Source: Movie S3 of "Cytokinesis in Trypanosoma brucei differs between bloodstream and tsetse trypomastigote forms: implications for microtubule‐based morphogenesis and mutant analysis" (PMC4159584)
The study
The authors use electron microscopy, fluorescence markers of microtubules and live imaging to describe cell shape and cytokinesis in two proliferating, cultured forms of this flagellated parasite: procyclic (tsetse midgut) and bloodstream (mammalian).

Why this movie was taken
It is part of the live-cell description of late cytokinesis. It appears to be label-free transmitted light (DIC), in grey, single panel, so no colour or marker reports a molecule. No mutation or drug treatment is mentioned for it. The form filmed is not stated with certainty, possibly bloodstream. Cells were kept on a heated stage at 28 °C (procyclic) or 37 °C (bloodstream). No clock or scale bar is visible in the first and last frames, and the frame interval is not given; the file has 1274 frames but only about 70 distinct ones.

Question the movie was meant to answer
How do the two daughters of a living, dividing trypanosome move and lie relative to each other late in division, and does their relationship change over time?

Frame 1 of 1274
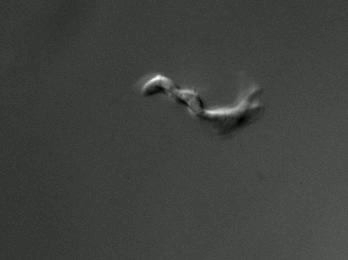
A dividing *Trypanosoma brucei* cell partitions a body whose shape is held by a corset of microtubules beneath the plasma membrane. Each daughter needs a flagellum, which emerges near the posterior end and is attached along most of the body; its beating bends and rotates the whole cell. From other work, this parasite divides without a contractile actomyosin ring. By late division the nucleus, kinetoplast and flagellum have been duplicated, and a furrow cuts lengthwise from the anterior end, between the old and new flagella, toward the posterior. The daughters can then stay joined near their posterior ends until the corset and membrane are resolved. The movie asks how two independently motile daughters lie and move while still tethered, and whether that arrangement changes.

Here the pair forms one sinuous, continuous body. Two thicker arms meet in a narrower middle that looks twisted, with strands that seem to cross around a small gap, so the daughters may be partly wrapped around each other or already joined nearly end to end. One far end forks into two blurred processes, probably beating flagella or separated anterior tips, which would fit a furrow that has opened there. Unlabelled DIC cannot show which daughter inherited the old flagellum, and one frame cannot establish where they are joined.

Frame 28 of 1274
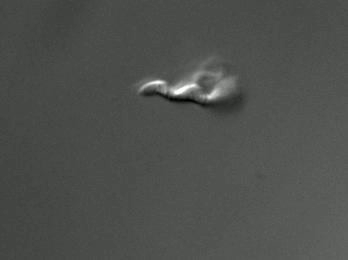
The flagella are bending and probably rolling the joined pair: its free, forked end has swung back and partly out of focus, while the opposite blunt end has hardly moved. The body now looks shorter, but a corseted cell is unlikely to contract this much, so the shortening is more likely bending and tilt seen in projection.

At the mobile end, one process arches away from the main body and encloses a gap, while a second, broader part points outward. This fits two anterior ends, each driven by its own flagellum, already free of each other while the rest stays together. If so, the quieter end is the shared posterior region and the daughters lie side by side, facing the same way, which weakens my earlier suggestion that they were nearly end to end. A single body folded back on itself could look similar. The twisted middle now appears as a continuous wavy stretch, and nothing shows that the furrow itself has advanced.

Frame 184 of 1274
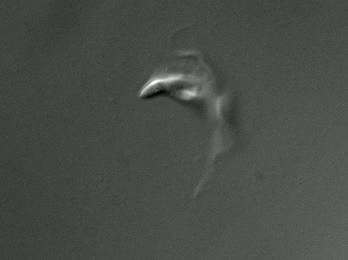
The two daughters appear to bend independently at their anterior ends while sharing a fairly still posterior region. The blunt end stays in place, probably resting on or stuck to the glass, while the rest swings to one side, out of focus and back again. The repeated return to full length supports bending and tilt rather than contraction.

Two slender extensions now diverge: one curls back over the body, and the other runs the opposite way to a fine tip. A similar but fainter split appeared partway through this interval. This strengthens the case for two free anterior ends, each with its own flagellum, joined toward the blunt end and still broadly side by side. The flagella probably pull the arms in different directions, loading the remaining connection.

A slit-like gap now lies closer to the blunt end, but rolling could expose an existing cleft, so furrow advance is unproven. The poses change too much between images to follow individual beats.

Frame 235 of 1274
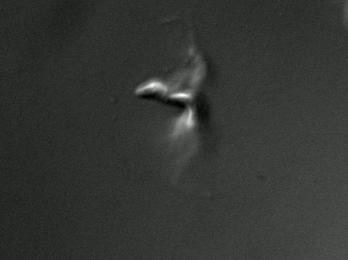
The two daughters now behave as separate arms hinged on a short shared posterior region. Partway through the interval both bodies came into focus, with a clear dark cleft between them. One lay along the blunt end while the other emerged beneath it and curled tightly back. They have since swung apart, and their blurred anterior parts point in nearly opposite directions, roughly across the axis of the joined part.

Seeing the cleft near the blunt end in differently bent poses makes a real division between the two bodies more likely than a chance overlap, though a fold remains possible. The furrow has therefore probably already passed much of the shared length, but its advance during this interval is not shown. The blunt end still barely moves, so the independently beating flagella probably swing each daughter about this anchor, bending and twisting the corset near the junction. A notch now sits just ahead of the blunt end, which may be the cleft seen at another angle. The wide spread came within a few images and could reverse, so it is not yet a lasting change in arrangement.

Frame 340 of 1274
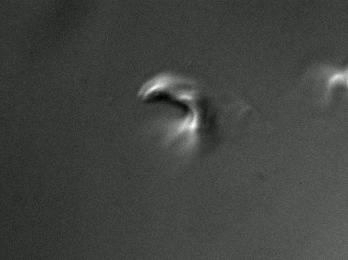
The wide spread between the daughters was a passing pose. Their free parts swung back to the same side of the anchored blunt end, stretched out into one long wavy line, and then hooked over again. The flagella are probably still driving this, and the return to full length after each fold again argues for bending rather than a change in cell shape.

The sharp bend forms at nearly the same distance from the blunt end before and after the straightening, so the pair may have a flexible point there, perhaps where the corset narrows or the furrow ends. Two bright strands briefly ran in parallel beyond this bend, which fits two free anterior parts lying side by side. However, the extended pose shows no clear double body, so a nearly end-to-end arrangement, which I had played down, remains possible.

The daughters have not visibly separated: the other trypanosome came in from outside the field and is a neighbour.

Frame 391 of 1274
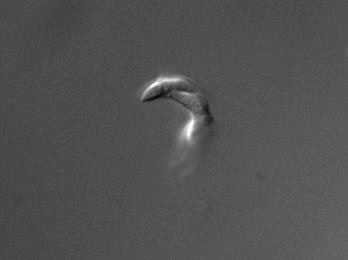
The daughters still bend and roll about a nearly stationary blunt end, and now lie closely against each other near it. The pair first stretched into a kinked line, with a narrow waist between the blunt part and the next bend, then curled back into a hook. In the hook, one smooth curved body lies along the outside and a broader, granular body emerges from under it at a notch. The same notch, with one body passing beneath the other, was seen earlier, so this is probably a real boundary between daughters rather than a chance fold. DIC cannot show whether membrane or corset still bridges it.

While the pair was stretched, a faint process rose from near the blunt part, away from the main arm. It may be the other daughter's flagellated anterior, out of focus; that would fit two free anterior ends and weaken the end-to-end reading. Flagellar beating probably rolls the bodies over each other. Separation is not visible, and furrow advance remains unproven.

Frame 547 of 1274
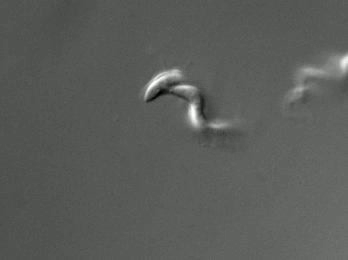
The daughters now show the clearest evidence yet of two free anterior ends on one shared posterior region. Partway through the interval the pair opened into a Y. One slender, wavy arm ran to a fine tip, while the other, broader near its base, made deep bends and then hooked back to a tip of its own. With the blunt posterior, that makes three ends, which a single folded body would not give, so the fold and end-to-end readings both lose ground. The different bends probably come from each daughter's own flagellum beating independently.

The arms have since folded up again. One body arches over the blunt region and appears to stop short, probably because its anterior tilts out of focus, while the other emerges beneath it and kinks away. The notch between them lies nearer the blunt end than the fork of the Y did, so the daughters were probably already divided further back but pressed together there. Furrow advance is therefore not shown, and the pair remains together. The trypanosome entering from outside is a neighbour.

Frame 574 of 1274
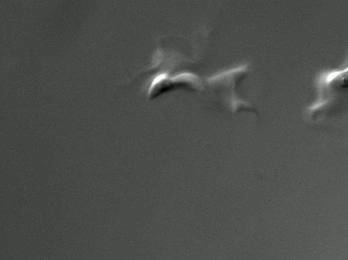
The two daughters have swung apart again, and their division now appears to reach close to the shared blunt end. A faint, out-of-focus process rises from just ahead of that end, arches up and away, and is probably one daughter's flagellated anterior lifted out of the focal plane. The other daughter stays low, curving away from the anchor and then kinking toward a fine tip. The process leaves at about the place where the notch lay in the folded pose, which supports the idea that the daughters were already divided that far back and merely pressed together. A third cell drifting overhead could look similar, but a comparable process rose near the blunt part earlier.

The far arm seems to branch, but a flagellum that moved during the exposure could draw one tip in two positions, so I would not count an extra end. The blunt posterior still holds its place and the pair remains together. The neighbour has drawn back slightly toward the edge of the field and is not touching.

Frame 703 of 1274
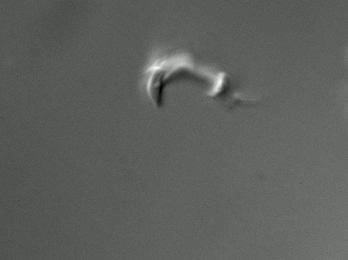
The two daughters still swing as separate arms on one shared posterior, and that posterior has now turned and slipped. It kept its place until the last image step, when the blunt part swung to a steeper angle and its tip shifted by roughly half the length of the blunt part. Nothing stuck to the glass moved with it, so the hold there has probably weakened, and the tethered pair can pivot as the flagella pull.

Partway through, both bodies came into focus side by side. One arched out and faded a short way from the blunt end, while the other ran on in a deep wave to a thin, probably flagellar, tip. They then spread apart, swung together out of the focal plane and back, stretched out, and hooked over again. Two arms arising repeatedly from the same place make a passing third cell unlikely, and the single fine tip supports discounting the earlier branch.

A dark streak now runs along the blunt part. It could be the cleft reaching further back, but turning also changes DIC shading, so furrow advance remains unproven. The daughters have not separated; the neighbour has mostly left the field.

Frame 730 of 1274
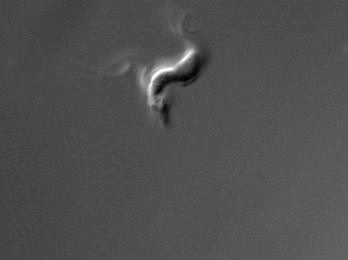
The two daughters now appear as separate arms with free, probably flagellated anterior ends, still held together at the posterior. One daughter has come into focus as a thick S-shaped body that ends in a faint, curling process, while a second process leaves from beside the bend near the posterior and runs the other way to a fine tip. These wisps probably mark flagella beating faster than the images are taken, and movement during the exposure may exaggerate their number of curls.

The posterior also looks different. A granular, notched step now separates the main body from a short, tapered tip that reaches further out than before. This could be one daughter's posterior projecting past the other's, with the remaining connection at the step, or a single posterior twisted and seen at a new angle. The tip has shifted again, by about as much as in the previous step, so whatever held it at the glass is no longer firm. With so few distinct images, neither furrow advance nor separation is shown.

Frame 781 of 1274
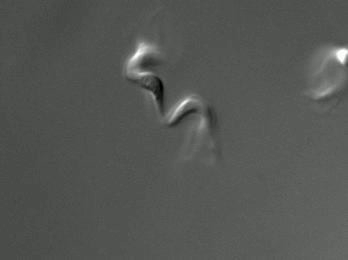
The two daughters now look like almost complete cells joined only by their tapered posterior tips, so cleavage has probably reached nearly the end of the body. They first opened into a sharp V, one long daughter with a wispy, probably flagellar end and the other looking short as its far part faded out of focus. They then unfolded until their anterior ends pointed in nearly opposite directions, though the bodies still meet in a V. Each body thins toward the meeting point, which a single bent cell would not readily explain.

This corrects my picture of a blunt shared posterior: that was probably two posteriors pressed together, and the earlier step one daughter lying over the other. The tip-to-tip arrangement I had played down is therefore right, at least for now. The junction has hardly moved, so it probably acts as a flexible hinge while the flagella pull the daughters around it. DIC cannot show whether membrane or microtubules bridge it, nor whether the furrow advanced or an existing split opened.

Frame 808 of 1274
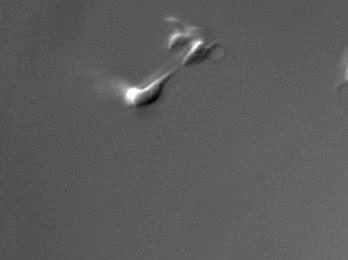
The two daughters now lie almost in line, posterior to posterior, and what looks like a long thin bridge between them is mostly one daughter's own sharply pointed posterior. The V has opened out: this daughter's thick body narrows smoothly to a fine point, and the other widens again at once beyond it before curling into a complicated, partly defocused anterior. A drawn-out bridge would keep an even width, so the real connection is probably very short and lies at the tip, where contrast almost vanishes. The far parts point away from each other, so the flagella, which pull each trypanosome forward with its flagellar tip leading, probably now tug in opposite directions and load this last connection. This strengthens the tip-to-tip reading.

The junction has also shifted well away from its earlier place, so the still point I described was a temporary hold, probably on the glass, that has slipped or let go.

A fainter strand runs beside the taper; it could be a flagellum or a second posterior edge. DIC cannot show what spans the tip. The daughters have not visibly separated.

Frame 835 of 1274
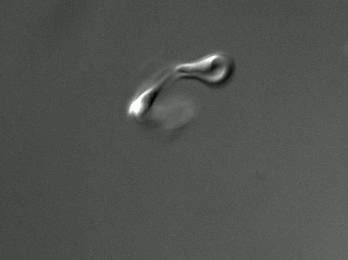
The two daughters are still joined at the posterior tip, but the nearer one's tapered posterior has bowed, so any pull that straightened it has probably eased or changed direction. This daughter is now swung to a steeper angle. Its other end dissolves into a large, faint oval beside it, probably its anterior curling out of the focal plane.

The opposite daughter has come into focus as a tight hairpin: one limb leaves the junction, turns round a rounded bend and runs back almost to where it began. Its flagellum is probably bending the body back on itself, which would fit the crumpled shape seen before. Two limbs lying side by side could instead be parts of both daughters meeting at the bend, which would weaken the tip-to-tip reading.

The narrow stretch has much the same length and again widens smoothly toward the nearer body, which fits a flexible, pointed posterior that keeps its shape rather than a bridge being drawn out. A fainter strand still runs beside it. DIC cannot show whether the contact at its tip is thinning, and separation is not visible.

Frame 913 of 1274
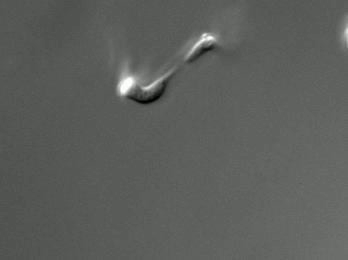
The two daughters still bend and fold about the point where their posteriors meet, and they have ended almost in line again. They first formed an S, each body widening away from the contact and bending to its opposite side. The earlier hairpin had opened into a single limb, which supports one daughter folded back on itself and so the tip-to-tip reading. The pair then folded sharply: one thick, wavy body filled the focal plane while the other lay blurred above it, with the two posterior tips still facing each other across a narrow gap at the fold. Then both swung back into line.

The tips stayed paired through this fold, so the connection is probably a real, flexible hinge. The nearer daughter's taper returns at a similar length, with no sign that it is being drawn out. It now fades close to the farther daughter, which could mean thinning or a local break, but tilt out of focus would look the same. Both far ends blur upward, probably as the flagella lift the anteriors. Separation is not shown.

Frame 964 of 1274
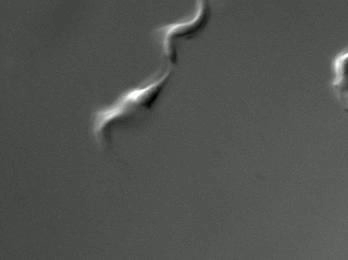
The two daughters remain connected posterior to posterior, and their meeting point has gone from straight to sharply angled, as a flexible hinge would when each flagellum moves its own cell. The pair first lay in line with the nearer daughter's fine taper running unbroken to the other body, so the fading I noted near the farther daughter was probably tilt, not thinning or a break. The nearer daughter's anterior dipped out of focus and reappeared as a seemingly detached piece, probably one bend of a three-dimensional wave. The farther daughter spread into a faint loop, perhaps its body folded back or its flagellum curving beside it.

Both then stretched out, the farther one as a wavy body running out of the field. The nearer daughter's taper now meets the other's narrow posterior at a kink, with almost nothing between the two tips. This fits a very short connection between two tapered posteriors, not a long bridge, though foreshortening could hide some. The contact is faint enough that DIC cannot distinguish a bridge from touching tips, so separation is still not shown.

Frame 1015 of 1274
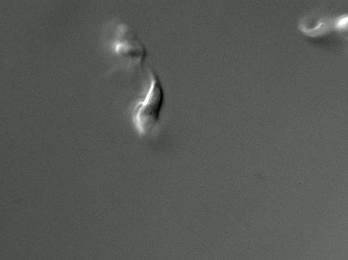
The two daughters remain tip to tip while each bends its own body, and their posterior hinge folds and then opens again. The pair first formed a zigzag: the nearer daughter's taper met the farther one's narrow posterior at a sharp angle, and both anteriors turned away. The farther daughter ended in a faint, wispy hook, probably its beating flagellar tip, while the nearer one's middle dipped out of focus, as in its earlier three-dimensional wave. Both then drew into compact shapes, more likely by coiling and tilting than by shortening of the corset. A bright, kinked line now runs along the nearer daughter, perhaps its attached flagellum or the edge of a fold.

The junction shifted sideways and the two tips moved with it, which favours a remaining connection over chance contact. Between them the link is very faint, so thinning is possible, but tilt would look the same and separation is still not shown. The neighbour has returned but is not touching.

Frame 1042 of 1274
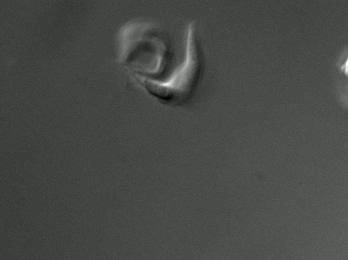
The two daughters have folded in against each other, so their last connection is hidden rather than visibly cut. One has curled into a nearly closed ring, partly out of focus. The other is bent like a boomerang, with one limb narrowing to fine strands beside the ring and the other running out to a straight, slender tip. Each flagellum is probably bending its own body, which the flexible corset allows without any real shortening. This supports coiling as the reason both looked compact before.

The join most likely lies where the narrowed limb meets the ring, which would make the slender tip a free anterior. However, that tip is smooth and unblurred, unlike the wispy anterior ends seen earlier, so it could be a posterior taper that has come loose. The boomerang's bend, where a granular bulge sits under the bright limb, could also be the two daughters meeting or overlapping. One pose cannot decide between these, and separation is possible but not shown.

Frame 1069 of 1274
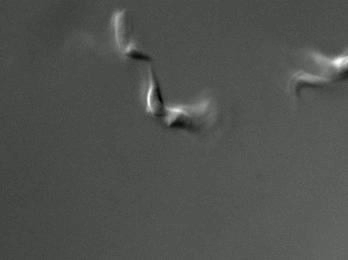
The two daughters have unfolded and lie posterior to posterior again, so the compact pose was probably a passing fold driven by their flagella, not the start of separation. One daughter's body narrows to a fine point aimed at the slim end of the other, and the two meet at a sharp angle. If the smooth, slender tip seen in the fold had been a posterior come loose, the tips would be unlikely to face each other again so closely; this makes that reading less likely, though it does not exclude it.

Beyond the junction, each daughter kinks and then blurs, one into a broad fan and the other into a faint upright limb. These are probably anteriors swept by the beating flagella and tilted out of focus.

A small gap with almost no contrast now lies between the tips. A very thin bridge, a tilted one or a fresh break would all look like this in DIC, so whether the tips now move together or drift apart is the useful test. The neighbour has come further into the field but is not touching.

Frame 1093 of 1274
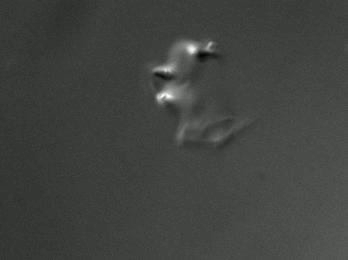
The two daughters have bent into a deep, three-dimensional wave, so only short stretches of each body now cross the focal plane and the junction cannot be picked out. The change falls between two successive distinct images, so the flagella moved the cells much faster than this movie samples.

The bright pieces are probably successive bends rather than fragments: one daughter seems to arch up to a small forked end, while the other runs from a granular bend into a faint, angular trace with a fine tip. That trace encloses a spindle-shaped loop, perhaps a flagellum beside its body or one that moved during the exposure. The neighbour has left its former place, so it could also contribute to this trace.

On my test of whether the tips drift apart, the daughters have stayed close, which favours a remaining tether. A faint arc joins two of the bends and might be the link, but could equally be one daughter's defocused body. Separation is neither shown nor excluded.

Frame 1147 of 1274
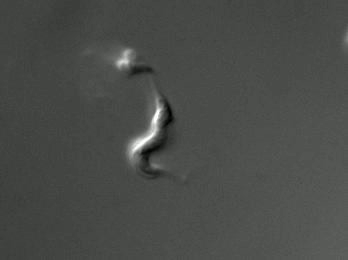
The two daughters are still acting as a tethered pair, with their posterior tips together while each flagellum bends its own cell. They unfolded from the deep wave, and the nearer daughter's long taper again reached the other's pointed end. The joint then bent the opposite way: the farther daughter swung across to the other side, while the nearer one's coiled anterior opened into a long wave ending in a wispy, probably flagellar, tip. The meeting point hardly moved during this swing, so the connection is probably a flexible hinge that can fold in either direction.

On my test of whether the tips drift apart, they found each other again after the deep wave and stayed together through the reversal, which favours a remaining bridge over a fresh break. The nearer taper fades just before the junction, so DIC still cannot show what spans it, or whether it is thinning. The neighbour is at the edge of the field, well clear of the pair.

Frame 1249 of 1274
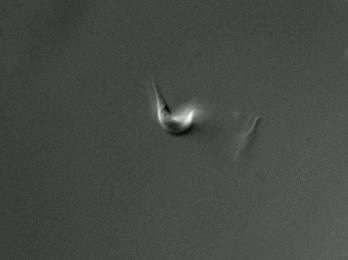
The two daughters have very probably separated. They were still together early in the interval, with the nearer daughter's sharp posterior clearly touching the other body, whose end projected slightly past the contact. By the next distinct image the partner was gone, and the taper has ended freely in all three images since. A partner merely tilted out of focus would probably have returned to the tip, as it did before. The break fell between images, and the contact did not visibly thin or lengthen first: it was clearer in the last joined image than before. In paralysed procyclic mutants, cells stay joined at their posterior ends until shaken apart (PMC1579245), so swimming forces may have helped here, but DIC cannot show what gave way.

The remaining daughter keeps the same smooth, pointed posterior it had while joined, so this taper was its own shape and not a stretched bridge; its body bends into a hook. Its tip sits almost exactly where the contact was, so it probably sticks to the glass, and some of the stillness I credited to the shared hinge may have been adhesion. Two other cells appear some distance away; one could be the departing sister, but neither can be traced back to the pair. The faint streak beyond the hook may be this daughter's flagellated anterior or another cell.

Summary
A late-dividing *T. brucei* is two cells, each bent by its own flagellum inside a flexible microtubule corset, sharing a last posterior connection. From other work, the furrow runs from anterior to posterior without a known role for actomyosin (PMC3261199), until the daughters are joined only at their posterior ends with flagella pointing apart (PMC1579245). From frame 1 to about 703, the daughters mostly lay folded or pressed together near a quiet blunt end while their anteriors swung freely, most clearly as a Y before frame 547. The blunt end slipped at 703 and 730, and by 781 the daughters met as two tapered posteriors in a V. By 808 they lay almost in line. The narrow stretch between them was mostly one daughter's pointed posterior, touching the other at a very short contact. From 835 to 1147 this contact opened, folded and reversed as the flagella probably pulled on it, and the pair survived tight folding at 1042. The partner was still at the tip in the image that begins at 1171, was gone in the next, at 1198, and did not return, so they very probably separated. One daughter remained, with the same pointed posterior. The frame interval is unknown, so these stages cannot be given in minutes.

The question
The movie answers this partly, and fairly well for arrangement. The daughters bend independently about a shared posterior, and their relationship changes: they are mainly side by side, with anteriors free, in the earlier part (391, 547), then mainly posterior to posterior (781, 808, 1015, 1147). Both could be positions of one hinge, so the change need not mark a new step of cleavage. The later arrangement is flexible, since the pair folded sharply at 886 and 1042 and reopened by 913 and 1069. Separation is supported by the free taper in the last three images, but the break fell between images. The early arrangement is less certain, because frame 1 could already show a nearly end-to-end pair. Furrow advance, the material at the contact and which daughter kept the old flagellum are not shown.

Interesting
First, the posterior contact works as a two-way hinge, and it stays short: the faint gap between the tips is at most about a tenth of a body length and closes again in the last joined image (808–1171). It may be a compliant membrane bridge, perhaps with few microtubules. In dividing procyclic cells, a line of the microtubule plus-end protein EB1 runs between the posterior tips (PMC3988969), so some microtubule ends may be there. I am moderately sure of the hinge but not of its contents. Tubulin and membrane markers, with fast imaging and electron microscopy of matched stages, would test this.

Second, the contact broke without visible thinning, after long and vigorous movement (1147–1198). Paralysed procyclic mutants stay joined at their posteriors and shaking frees them (PMC1579245), while bloodstream cells lacking the microtubule-severing enzyme spastin stall at abscission (PMC3261199). Force may therefore be needed but not sufficient, with release waiting for local severing. Confidence is low for this cell, because sampling is sparse. Pulling normal and spastin-depleted pairs apart with optical tweezers, and timing release, would test it.

Third, the remaining daughter's tip held almost the same spot just before and after release (1147–1249), as the blunt end did earlier until it slipped. Posterior adhesion to glass could give the daughters something to pull against, or be an artefact of the chamber. Confidence is low to moderate. Comparing non-stick surfaces and free suspension, using three-dimensional tracking, would show whether adhesion changes arrangement or separation time.

